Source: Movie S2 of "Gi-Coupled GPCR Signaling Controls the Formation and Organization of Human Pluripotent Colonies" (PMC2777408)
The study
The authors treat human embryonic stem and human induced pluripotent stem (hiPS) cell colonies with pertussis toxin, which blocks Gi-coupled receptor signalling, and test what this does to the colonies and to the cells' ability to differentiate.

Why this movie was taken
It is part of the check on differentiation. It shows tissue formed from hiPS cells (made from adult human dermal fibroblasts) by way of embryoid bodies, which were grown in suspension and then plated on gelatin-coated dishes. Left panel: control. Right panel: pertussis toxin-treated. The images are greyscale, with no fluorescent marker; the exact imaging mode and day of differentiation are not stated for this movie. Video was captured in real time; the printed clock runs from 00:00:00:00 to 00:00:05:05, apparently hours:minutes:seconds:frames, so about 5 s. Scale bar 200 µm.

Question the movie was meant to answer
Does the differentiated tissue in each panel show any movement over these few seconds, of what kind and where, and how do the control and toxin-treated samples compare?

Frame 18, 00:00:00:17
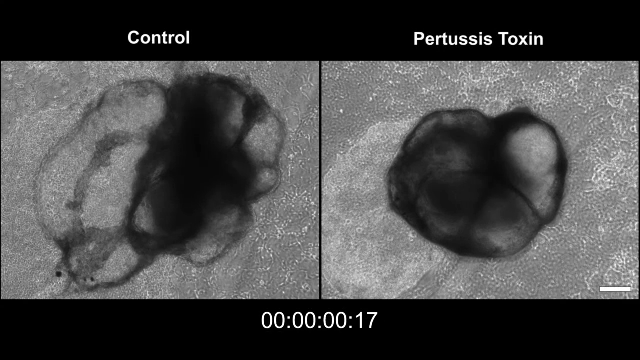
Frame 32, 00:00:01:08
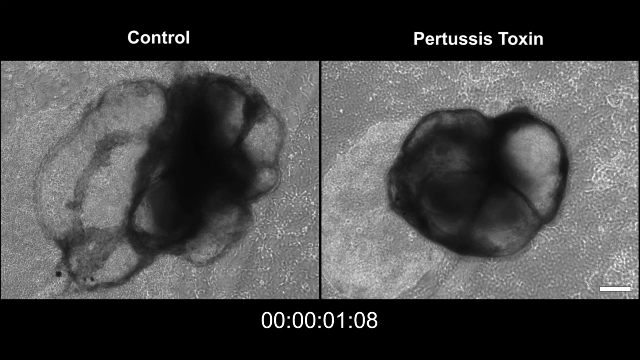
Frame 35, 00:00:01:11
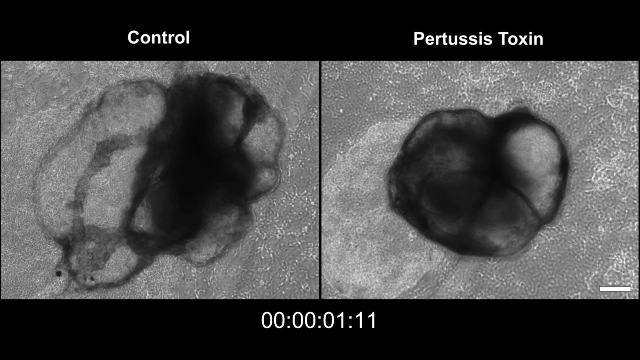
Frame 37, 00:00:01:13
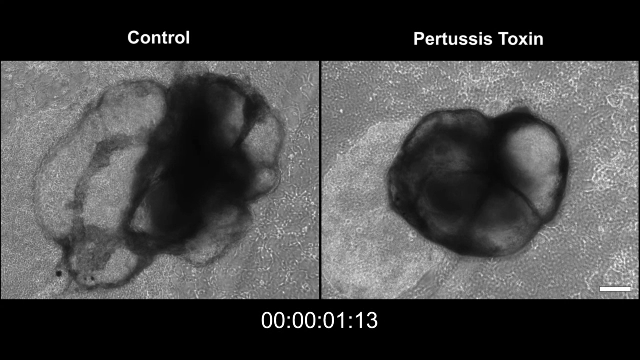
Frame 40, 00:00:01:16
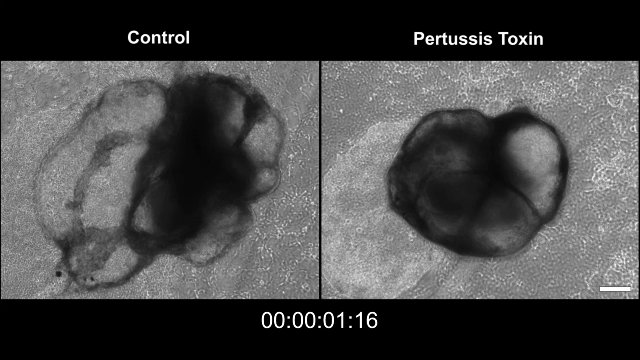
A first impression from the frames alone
Two sites in the treated body are locked 3:2, with a lengthening delay, a dropped response and a reset. Seen: the dense half contracts at about 00:12, 01:08, 02:05, 03:03, 04:00 and 04:20. The clear-chamber wall pulls inward at about 00:15, 01:20, 03:07 and 04:13. The wall follows successive dense-half beats by about 0.12 s, 0.5 s, not at all, 0.17 s, then 0.54 s, so the order short, long, dropped, short, long is seen almost twice. The wall's own intervals (about 1.2, 1.5, 1.25 s) are less even than the dense half's (about 0.83-0.92 s). Established: Wenckebach-type block gives this order when excitation crosses partly recovered or poorly coupled cardiac tissue. Inference: a weak cell bridge between the chambers is acting as a node-like delay. A delay of half a second over a few hundred micrometres would be very slow conduction, so the bridge would have to be thin, poorly coupled or made partly of non-muscle cells. A second pacemaker at about two thirds of the rate would look similar, and the movie holds fewer than two full cycles.

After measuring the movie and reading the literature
Skipped-beat rhythm between two beating sites, treated and control
In a beating stem-cell-derived body, a second contracting patch follows the main one after a short wait, then a longer wait, then misses a beat and starts over, in an order resembling a partial heart block, and the untreated body in the same movie shows the same order, so the toxin is not needed for it.

Electrical conduction cannot be tested in this movie: there is no dye, pacing or cutting. One fit also went against the reader: in the treated body, a perfectly regular independent pacemaker reproduces all four wall beats to within 1.1 frames rms, about the timing error. What follows is therefore a well-measured rhythm with an inferred mechanism.

The rhythm is real. The treated body's dense half contracts every 0.87 s, very evenly. The wall of the clear chamber pulls in 0.15 s after the first beat, 0.53 s after the second, not after the third, then 0.20 and 0.61 s after the next two. That is four answers and one certain miss in five scoreable beats; the sixth comes too near the end to score. The wall's pull is its own: dense-half beats push it slightly outward, while its inward pull is about 2 px or nothing. The clip is not looped, and the order of delays survives 27 of 27 choices of site and threshold on either time axis.

The control panel is the useful comparison. Its main mass contracts about every 1.4 s, and an upper-right patch follows after about 0.33 s, 0.66 s, not at all, then 0.42 s, again all-or-none. The first main beat began before the clip, so that first delay is approximate. The order is thus seen in two of two bodies, and toxin is not required for it.

For mechanism, the control is stronger. Its patch intervals, 42.6 and 62.3 frames, match the 42 and 60 expected when a lengthening delay ends in a dropped beat; a regular pacemaker misses by 4.7 frames and a simple phase-reset one by 3.3. In both bodies delay shrinks with recovery, less steeply than the -1 an independent clock demands. But the control slope rests on two points, and a very irregular pacemaker (20-27% jitter) would give it 11-20% of the time. I put conduction block at 0.5 for the treated body and 0.7 for the control. A thin, partly non-muscle bridge is untested.

The paper mentions only 'rhythmically beating foci'; Figure 6 has no beating data. The nearest paper opened maps the same growing delay and drop in the paced rabbit AV node (PMC10154624); poor fibroblast bridges also slow and break synchrony (PMC3123623), while dissected human clusters usually activate within 15 ms (PMC4700458). What is left is a new case of a known kind, seen unpaced in two bodies, needing minutes of dye recording and pacing.

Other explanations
1. Independent second pacemaker at about two thirds of the rate. For: fits the treated body to rms 1.1 frames; the order alone arises by chance in 0.20-0.30 of runs with the ratio fitted and jitter up to 10%, about 0.06 with any ratio 1-2.5; at 10% jitter the treated slope has p=0.19, at 20% 0.49. Against: follower CV is 9% against the driver's 2%; p=0.025 at 5% jitter. Control fits badly (rms 4.7; slope p=0.006 at 10% jitter, though 0.11 at 20% and 0.20 at 27%, its own observed CV). So a very irregular pacemaker is not excluded. Likelihood 0.25 treated, 0.12 control.
2. Second pacemaker phase-shifted by the main focus. For: best simple rule fits treated to rms 0.7 frames. Against: control rms 3.3; only one rule family was tried, with more free parameters than the data can fix. Likelihood 0.18 treated, 0.12 control.
3. Stretch coupling: each dense-half beat bulges the wall outward. For: bulge precedes every response. Against: bulge is alike (0.50-0.66 px) on short, long and missed beats, so wall recovery would still have to set the timing. Likelihood 0.05.
4. Passive motion, loop, splice or drift. Against: opposite-sign motion, still background, no repeated clip. Likelihood <0.02.

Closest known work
Nearest opened: PMC10154624, rabbit AV node optical mapping; step delay grows from 26 to 89 ms under rapid pacing until a beat fails. Same: growing delay, then a drop. Differs: a real node, paced, electrical data, delays several-fold shorter.
PMC3123623 (opened): heart cells joined through fibroblasts, delays 0.7-11 ms, sometimes losing synchrony. Same: poor bridge slows and fails. Differs: engineered cells; no Wenckebach order in the passages read.
PMC4700458 (opened): dissected hESC cardiac clusters, activation typically <15 ms, no structural delay. Differs: no linked multi-site bodies.
PMC4585316 (opened): stem-cell cardiomyocyte strands, 5.5 cm/s, no block.
PMC4710702 (opened, no passage matched; abstract): regional Ca synchrony in hiPSC clusters.
From memory, untested: Igelmund et al. 1999, propagation failures in ES-cell-derived cardiomyocyte cultures; Wenckebach rhythms in chick heart cell aggregates.
Left as new: the order arising unpaced in 2 of 2 filmed human iPS embryoid bodies. Ten searches of open titles and abstracts found no such report, which is weak evidence of absence.

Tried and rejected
Looped or spliced clip (rejected). Passive wall drag (rejected). Site, threshold or time-axis choice (order holds in 27 of 27 treated and 47 of 48 control combinations over both axes). Toxin as necessary cause (rejected). Strictly regular independent pacemaker: NOT rejected in the treated body (rms 1.1 frames), poor in the control (rms 4.7). Simple phase-reset pacemaker: fits treated (0.7), poor in control (3.3). Sixth treated beat as a second drop (not accepted). Movie S1 as a test (not informative). Feedback of wall on dense half (driver variation under about 1 frame; not judged).

